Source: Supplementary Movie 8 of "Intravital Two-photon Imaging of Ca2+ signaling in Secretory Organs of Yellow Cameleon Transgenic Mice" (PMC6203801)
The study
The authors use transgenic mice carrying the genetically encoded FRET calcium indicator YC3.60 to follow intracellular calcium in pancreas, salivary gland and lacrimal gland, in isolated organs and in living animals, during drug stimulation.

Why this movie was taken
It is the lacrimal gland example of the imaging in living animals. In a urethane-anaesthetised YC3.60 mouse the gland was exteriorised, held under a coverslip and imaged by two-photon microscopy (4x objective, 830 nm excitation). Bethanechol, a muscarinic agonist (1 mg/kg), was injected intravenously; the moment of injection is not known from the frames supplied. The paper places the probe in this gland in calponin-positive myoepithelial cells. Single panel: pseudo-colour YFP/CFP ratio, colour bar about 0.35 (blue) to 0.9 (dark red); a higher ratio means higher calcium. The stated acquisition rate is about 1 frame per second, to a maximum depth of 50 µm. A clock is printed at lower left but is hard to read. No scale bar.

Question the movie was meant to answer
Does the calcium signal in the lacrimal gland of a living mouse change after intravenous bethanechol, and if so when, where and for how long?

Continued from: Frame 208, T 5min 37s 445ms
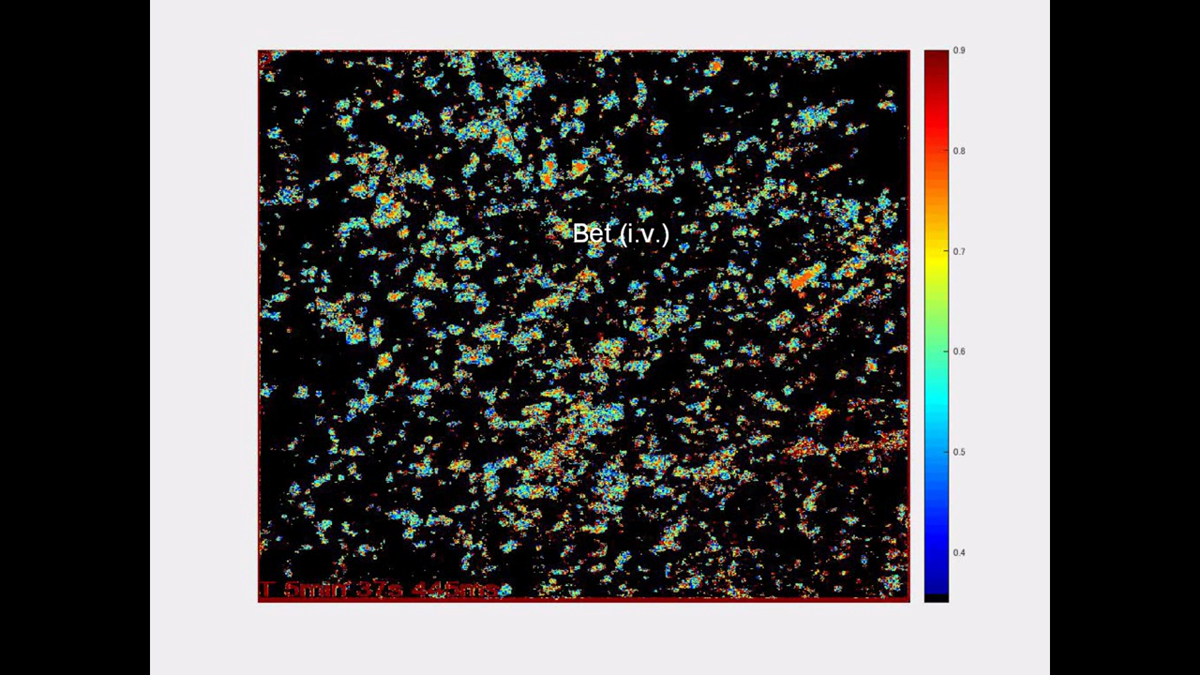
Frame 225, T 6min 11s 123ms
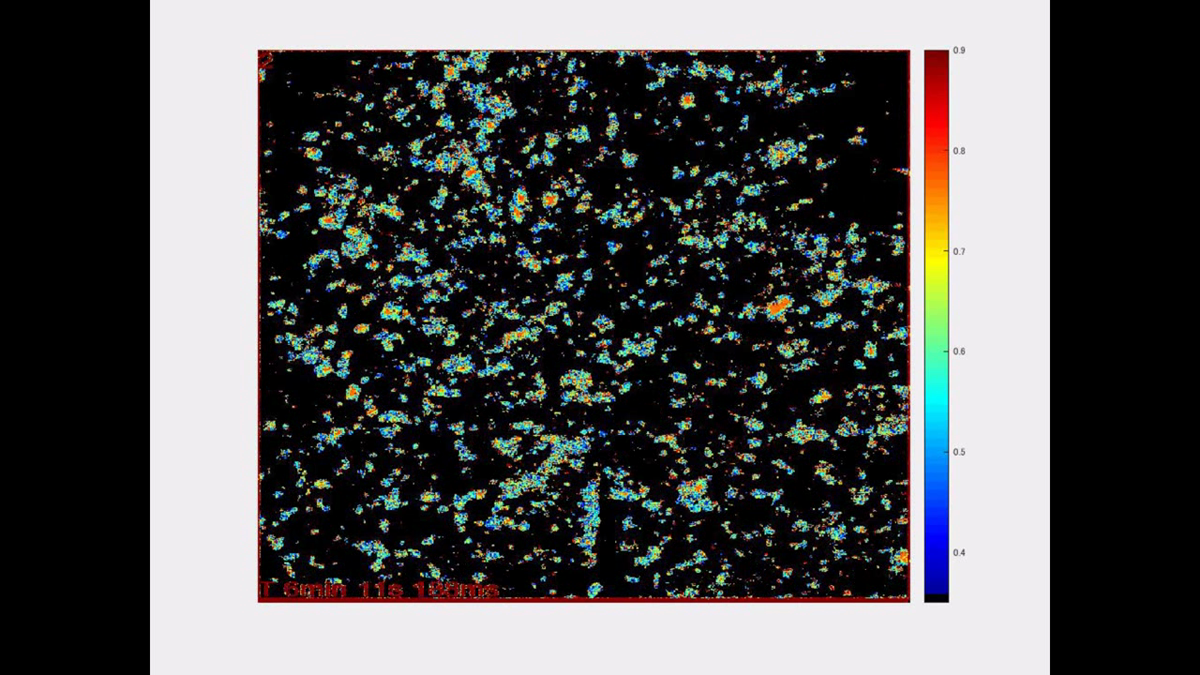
The gland's calcium signal falls back toward rest between 5 min 54 s and 6 min 11 s, about one to one and a half minutes after the injection label first appeared. At 5 min 54 s the patches are compact, yet the typical ratio is still about 0.60 and 40% of matched patches remain more than 0.03 above baseline, mostly in the upper left and centre; the lower right is already near rest. By 6 min 11 s the typical ratio is below 0.59 and matched patches no longer differ clearly from baseline. This gradual, regionally staggered fall fits calcium pumps clearing a modest muscarinic transient better than motion alone.

The lower-central strand lags behind, still near 0.61 against its resting 0.55 to 0.58, so a few groups may hold calcium longer.

Most of the tissue moved down and left before 5 min 54 s, then nearly stopped. Recognisable patches in the upper left and at the right kept almost the same spacing, which fits whole-gland displacement better than myoepithelial contraction. Focus probably changed with that jump, so the late differences between regions should be read with care.

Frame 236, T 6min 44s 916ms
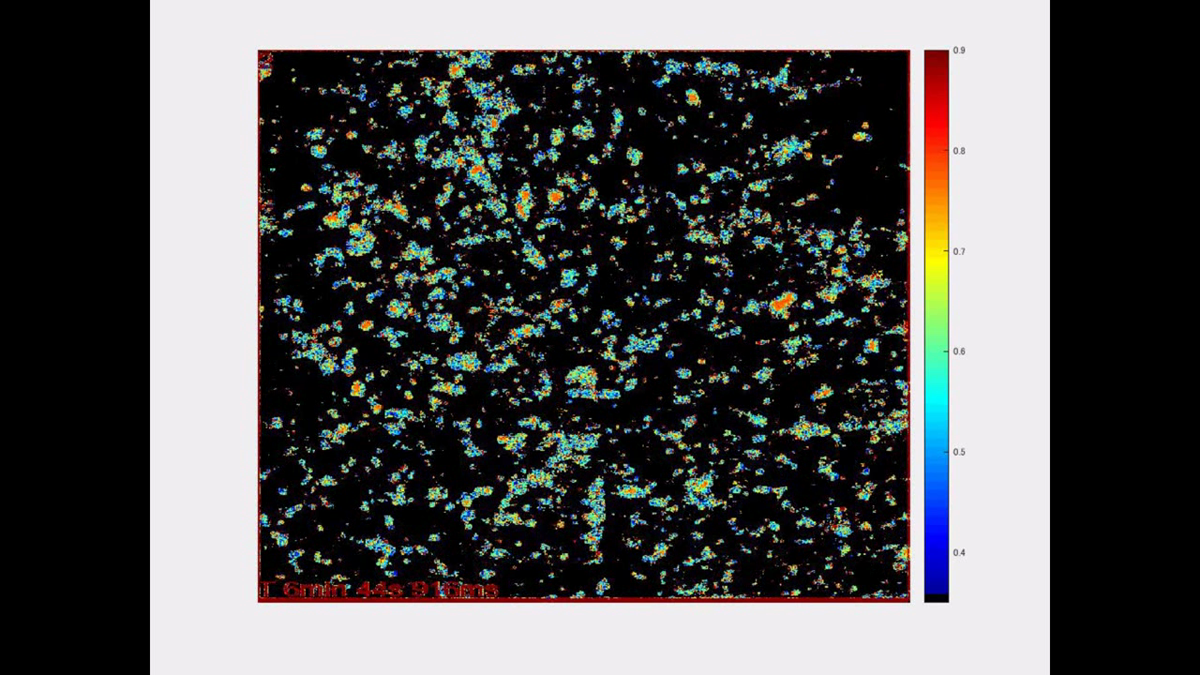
The gland as a whole is near resting calcium about two minutes after the injection label appeared, but not quite back. The typical ratio is about 0.59, roughly 0.01 above the level before injection, and the lower-central strand is slower still, near 0.60 against its resting 0.55 to 0.58. Falling muscarinic drive, with pumps clearing calcium at different speeds in different cells, could leave such a tail. A slightly different focal plane after the earlier jump could also account for part of it. The patches are compact now, so smearing does not.

Two neighbouring patches in the upper left-centre strengthened slightly near 0.75 to 0.8 by 6 min 28 s and keep high cores at 6 min 44 s. A small group beside the lower-central strand gains one too, while another farther right weakens. These mixed changes, with the strand fragmenting, fit a depth change or noise better than a new drug response. Patches shift slightly right and mostly upward together, without converging, so contraction is not evident.

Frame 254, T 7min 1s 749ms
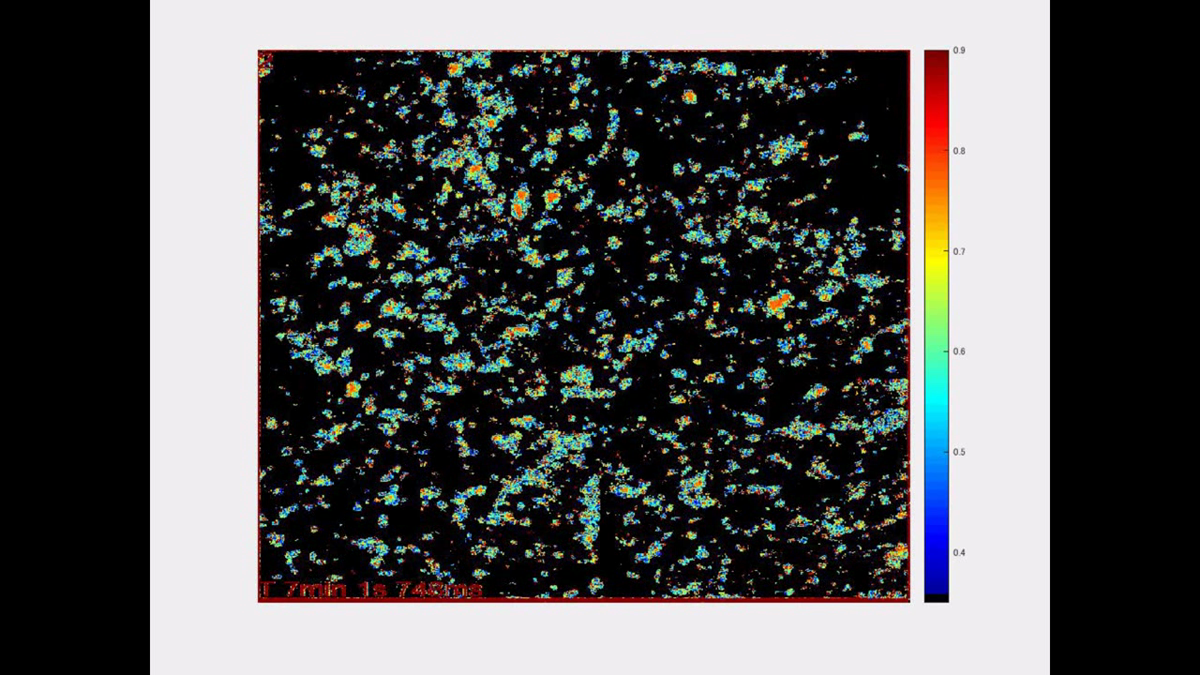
The gland remains near resting calcium about 2 min 15 s after the injection label appeared, with no second rise. The typical ratio is about 0.59, and the lower-central strand has come down to about 0.58, at the upper end of its resting range. Bethanechol resists cholinesterase, so some drug is probably still present; a response that has nonetheless faded suggests falling drug concentration, receptor desensitisation or emptied stores without strong calcium entry. The movie cannot separate these, and oscillations shorter than the 17-second updates could be missed.

Local changes remain mixed. One of the two upper left-centre patches keeps an enlarged core near 0.8 and a group at the lower right edge strengthens, while a spot near the upper right and one beside the lower-central strand lose their high cores. The strand itself becomes more continuous at low ratio, and patches shift slightly left together without converging. A small depth change explains this better than calcium release or contraction.

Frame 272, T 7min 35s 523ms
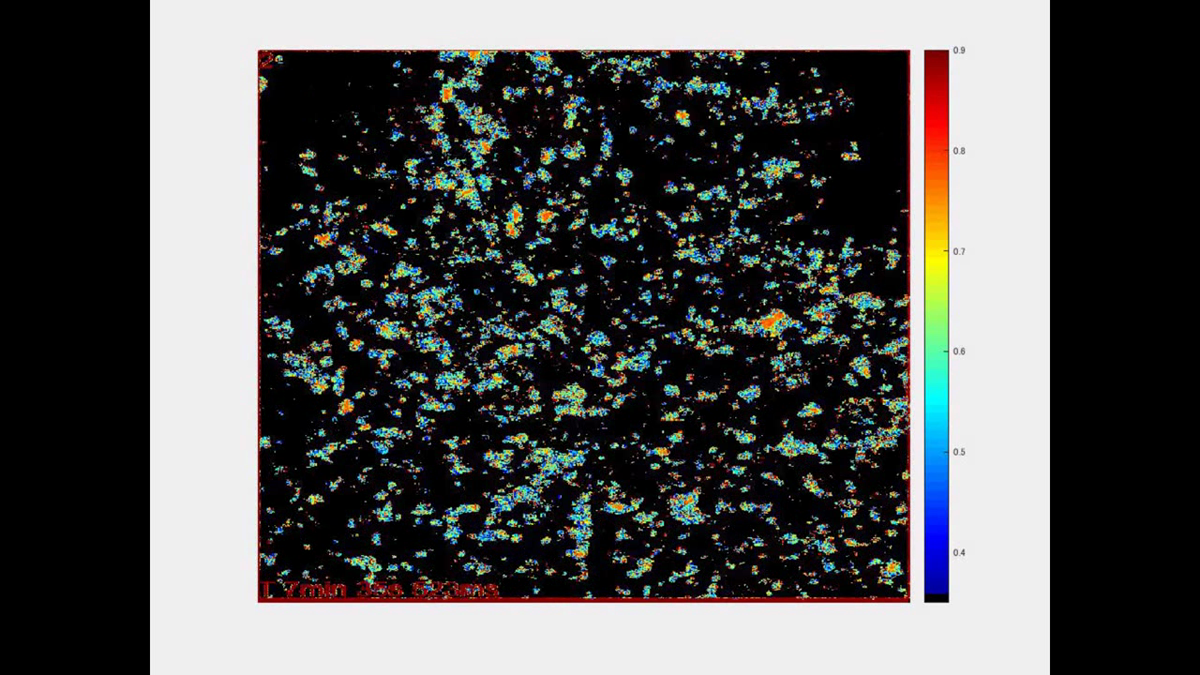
The gland moves abruptly again and its calcium ratio rises a second, smaller time, about two and a half minutes after the injection label appeared. Around 7 min 18 s the typical ratio reaches about 0.605, from 0.59, most regions share the change, and about a third of matched patches gain more than 0.03. A group at the upper edge, newly carried into view, reads near 0.75 to 0.8. A brief muscarinic or stretch-evoked release could do this. However, patches stretch diagonally in this update only, the lower-central strand does not rise, and by 7 min 35 s the typical ratio is back below 0.59. Unlike the first response, this rise is never seen in compact patches, so motion or a depth change is at least as likely.

The gland settles lower and slightly left. Patches at the upper left moved somewhat farther than lower ones, narrowing their spacing by about one to two percent. Weak contraction could do this, but tilt or scan distortion could too. Repeated jolts suggest body movement or strong breaths, perhaps promoted by bethanechol's effects on other organs.

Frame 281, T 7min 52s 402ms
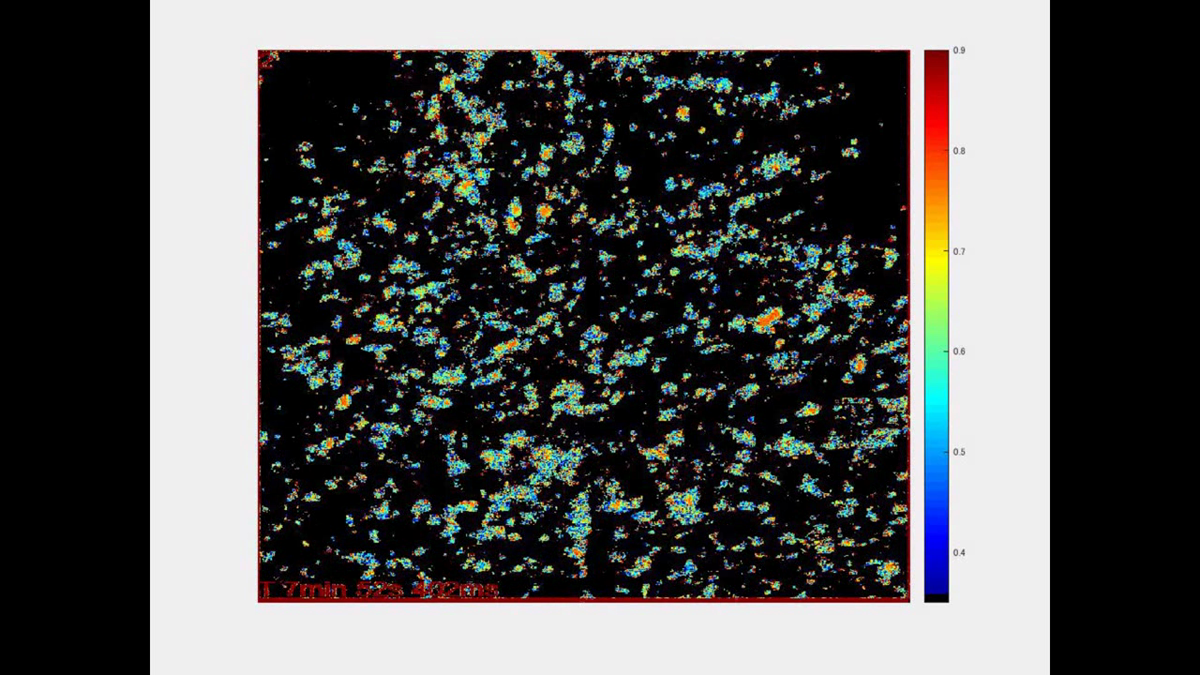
The gland stays near resting calcium about 3 min 5 s after the injection label appeared. The typical ratio is about 0.59, only about 0.01 above the level before injection, and the myoepithelial groups do not begin a new shared response. That small excess could be a residue of the drug effect or a result of the changed focal plane. The local changes go both ways: the branched upper-left group and a patch near the right edge gain cores near 0.75, while the upper-edge group loses its remaining high core and one of the two upper left-centre patches weakens at its top. Cells may differ in muscarinic sensitivity, but gains and losses together fit noise and altered focus better.

Upper and left patches move back upward while those at the lower right barely shift, undoing part of the narrower spacing seen at 7 min 35 s. Relaxation after a weak contraction could do this. Tilt or elastic recoil is more likely, because no fall in calcium accompanies it. Many patches also lean along one diagonal, which probably reflects residual motion rather than cells changing shape.

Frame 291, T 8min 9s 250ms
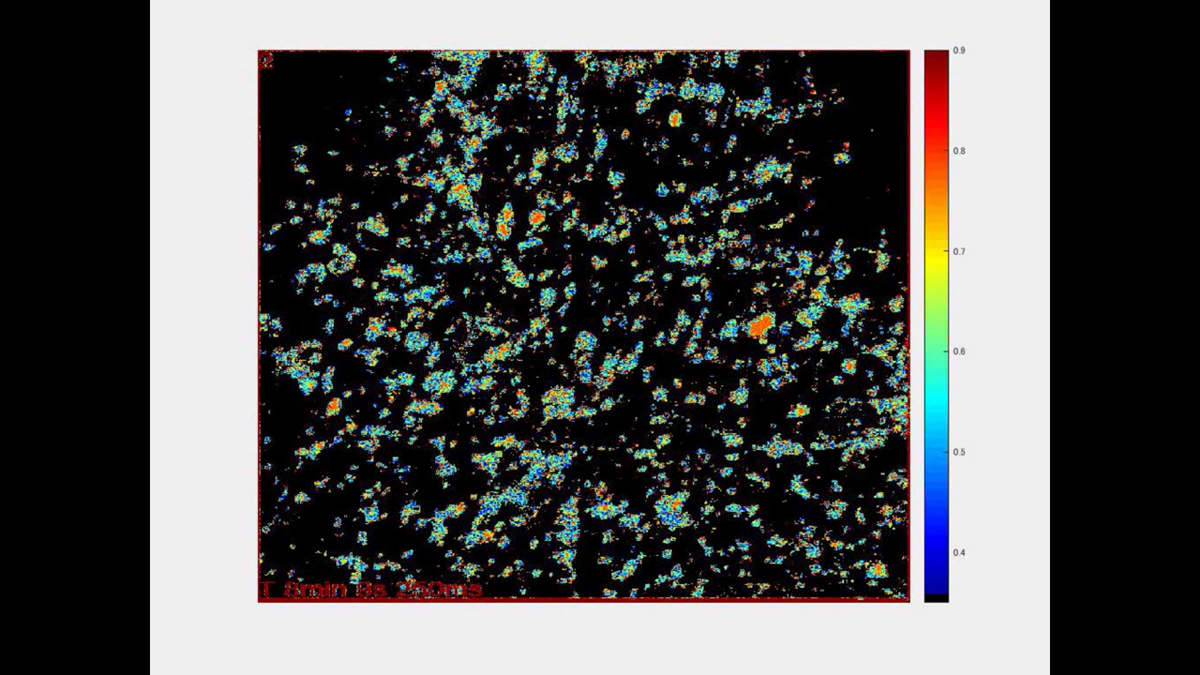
The gland stays near resting calcium about 3 min 22 s after the injection label appeared, and the probable myoepithelial cells show no new shared response. The diagonal lean has largely gone and most patches look compact again, which supports residual motion over a change in cell shape. The typical ratio is unchanged at about 0.59, still about 0.01 above the level before injection. A weak lasting drug effect or a different focal plane could each explain so small an excess.

High cores again change in both directions. The foot of the lower-central strand and a small group to its upper right lose theirs, while a small patch to the strand's left gains one. The long-standing high patch at the right rounds up but stays near 0.75 to 0.8, so its calcium need not have risen. The central group fills in at low ratio, as expected if a slightly different depth came into focus.

Most patches move left and slightly down together. Upper ones descend a little farther, but without a clear calcium rise this suggests tilt or settling more than myoepithelial squeezing.

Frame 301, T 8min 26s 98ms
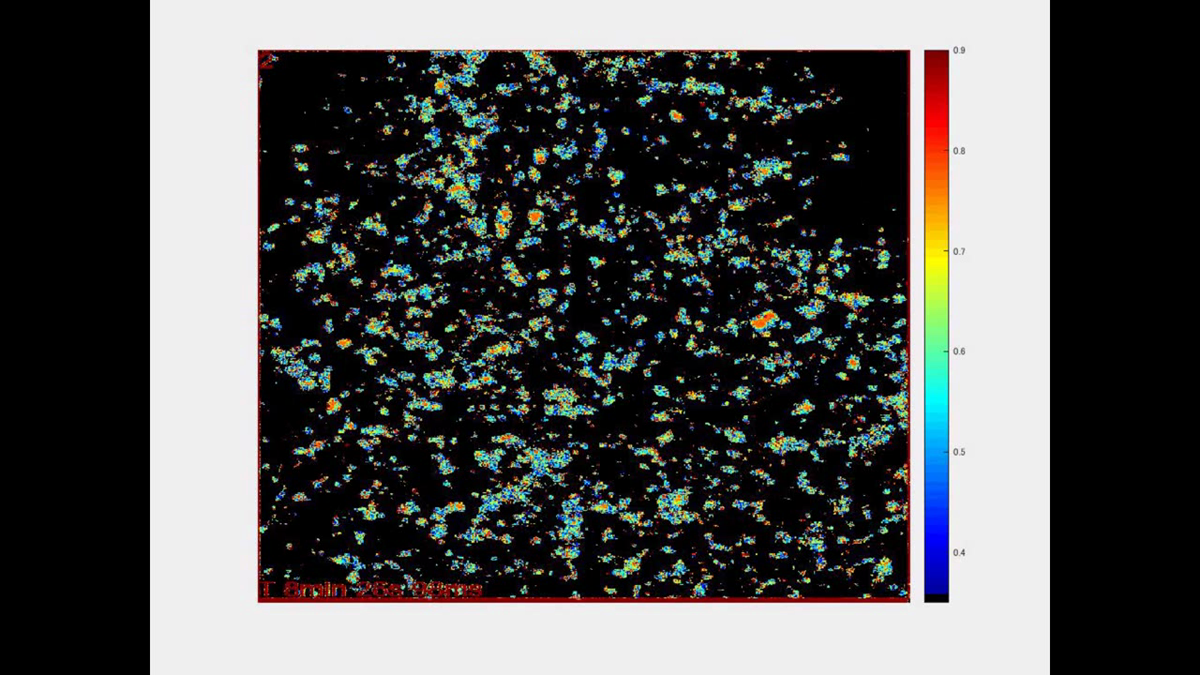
The gland stays near resting calcium about 3 min 39 s after the injection label appeared, and the probable myoepithelial groups show no new shared response. The typical ratio holds near 0.59, the same small excess of about 0.01 as in the last two updates. A branched group near the right edge and a strand below it gain spots near 0.7 to 0.75, but the group beside the foot of the lower-central strand and the one at the lower right corner lose most of their high cores. Neighbours changing in opposite directions again fit altered depth better than muscarinic store release, though small local responses could be hidden among them.

Several patches, including the long-standing high patch at the right, look flatter, which probably reflects motion during the scan. The right-hand patches shift slightly right and up while the upper left-centre pair moves slightly left, so spacing widens a little. Contraction should draw patches together, so myoepithelial squeezing is not supported; relaxation is possible, but without a shared calcium fall tilt or recoil is likelier.

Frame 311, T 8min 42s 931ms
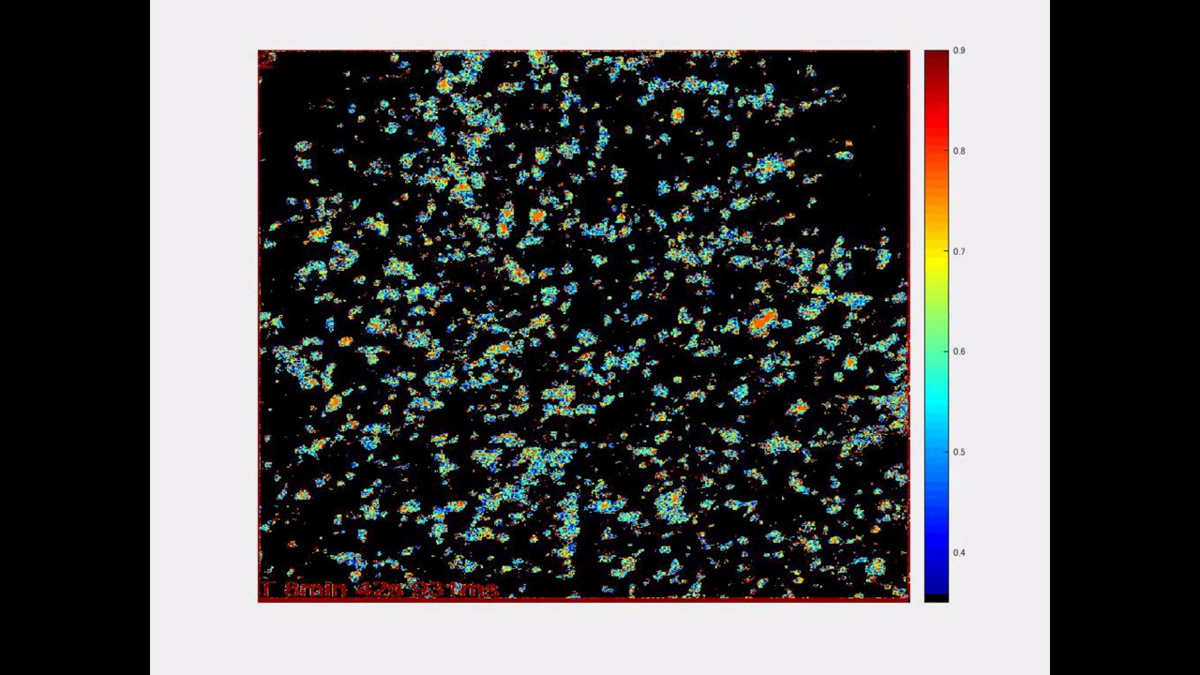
The gland returns to its resting calcium level about 3 min 56 s after the injection label appeared. The typical ratio drops from about 0.59 to 0.58, and matched patches no longer differ from their values before injection. The small excess of the past minute has therefore gone, which could mark the end of a weak drug effect or a return of the earlier focal plane. The branched group near the right edge falls back to about 0.5 to 0.6 and the strand below it also reads lower. Elsewhere, the group beside the foot of the lower-central strand regains a high core and a patch below the upper left-centre pair gains one. The long-standing high patch at the right stays near 0.75 to 0.8 without recruiting neighbours.

Left-hand patches shift slightly right while those at the lower right shift slightly left, largely undoing the earlier widening. Myoepithelial contraction could draw tissue together like this, but the ratio falls rather than rises, so elastic recoil or scan distortion is likelier.

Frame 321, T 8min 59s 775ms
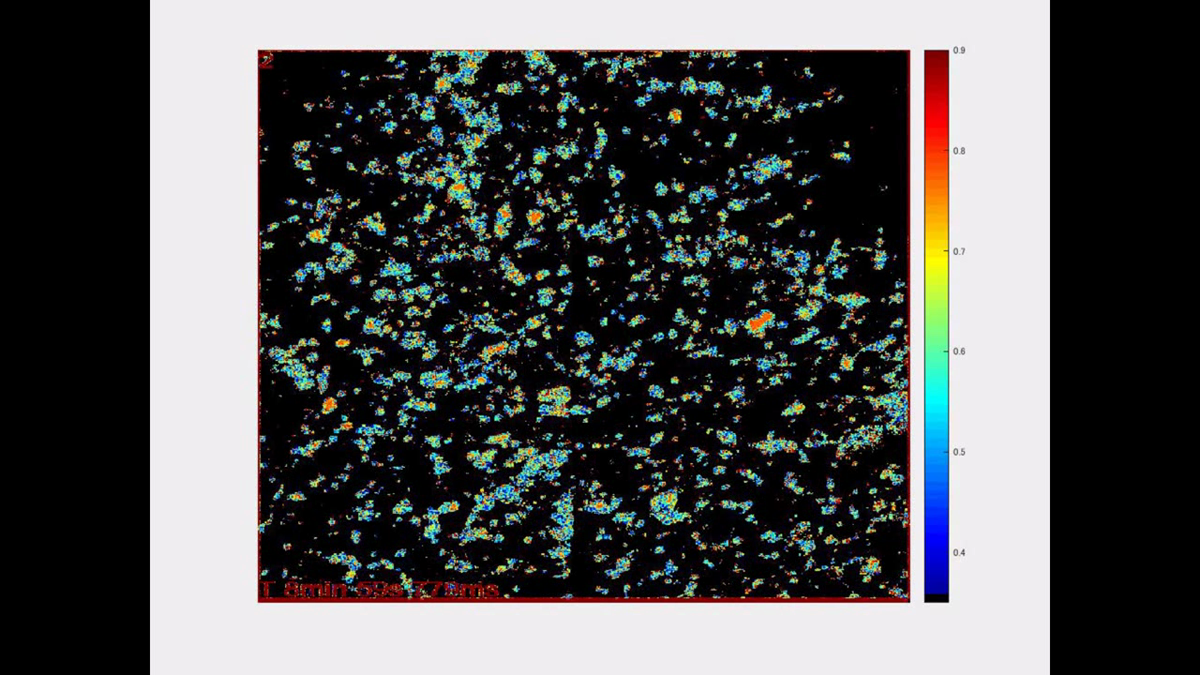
The gland stays at resting calcium about 4 min 13 s after the injection label appeared, with a typical ratio near 0.58, and no new shared myoepithelial response develops. The patch below the upper left-centre pair loses much of the core it had just gained, and a patch toward the lower right weakens, while an elongated patch left of centre and an isolated one at the left strengthen toward 0.75 to 0.8. Gains that fade within one 17-second update resemble noise or refocusing more than sustained release, although brief local transients could look the same.

The large central group and the oblique strand below it fill in at low ratio, as expected if more of them entered focus; contraction driven by calcium should raise the ratio. Nearly all patches move left, the lower-central ones farther than the upper ones. That uneven slide suggests slight shear or tilt of the exteriorised gland rather than myoepithelial squeezing.

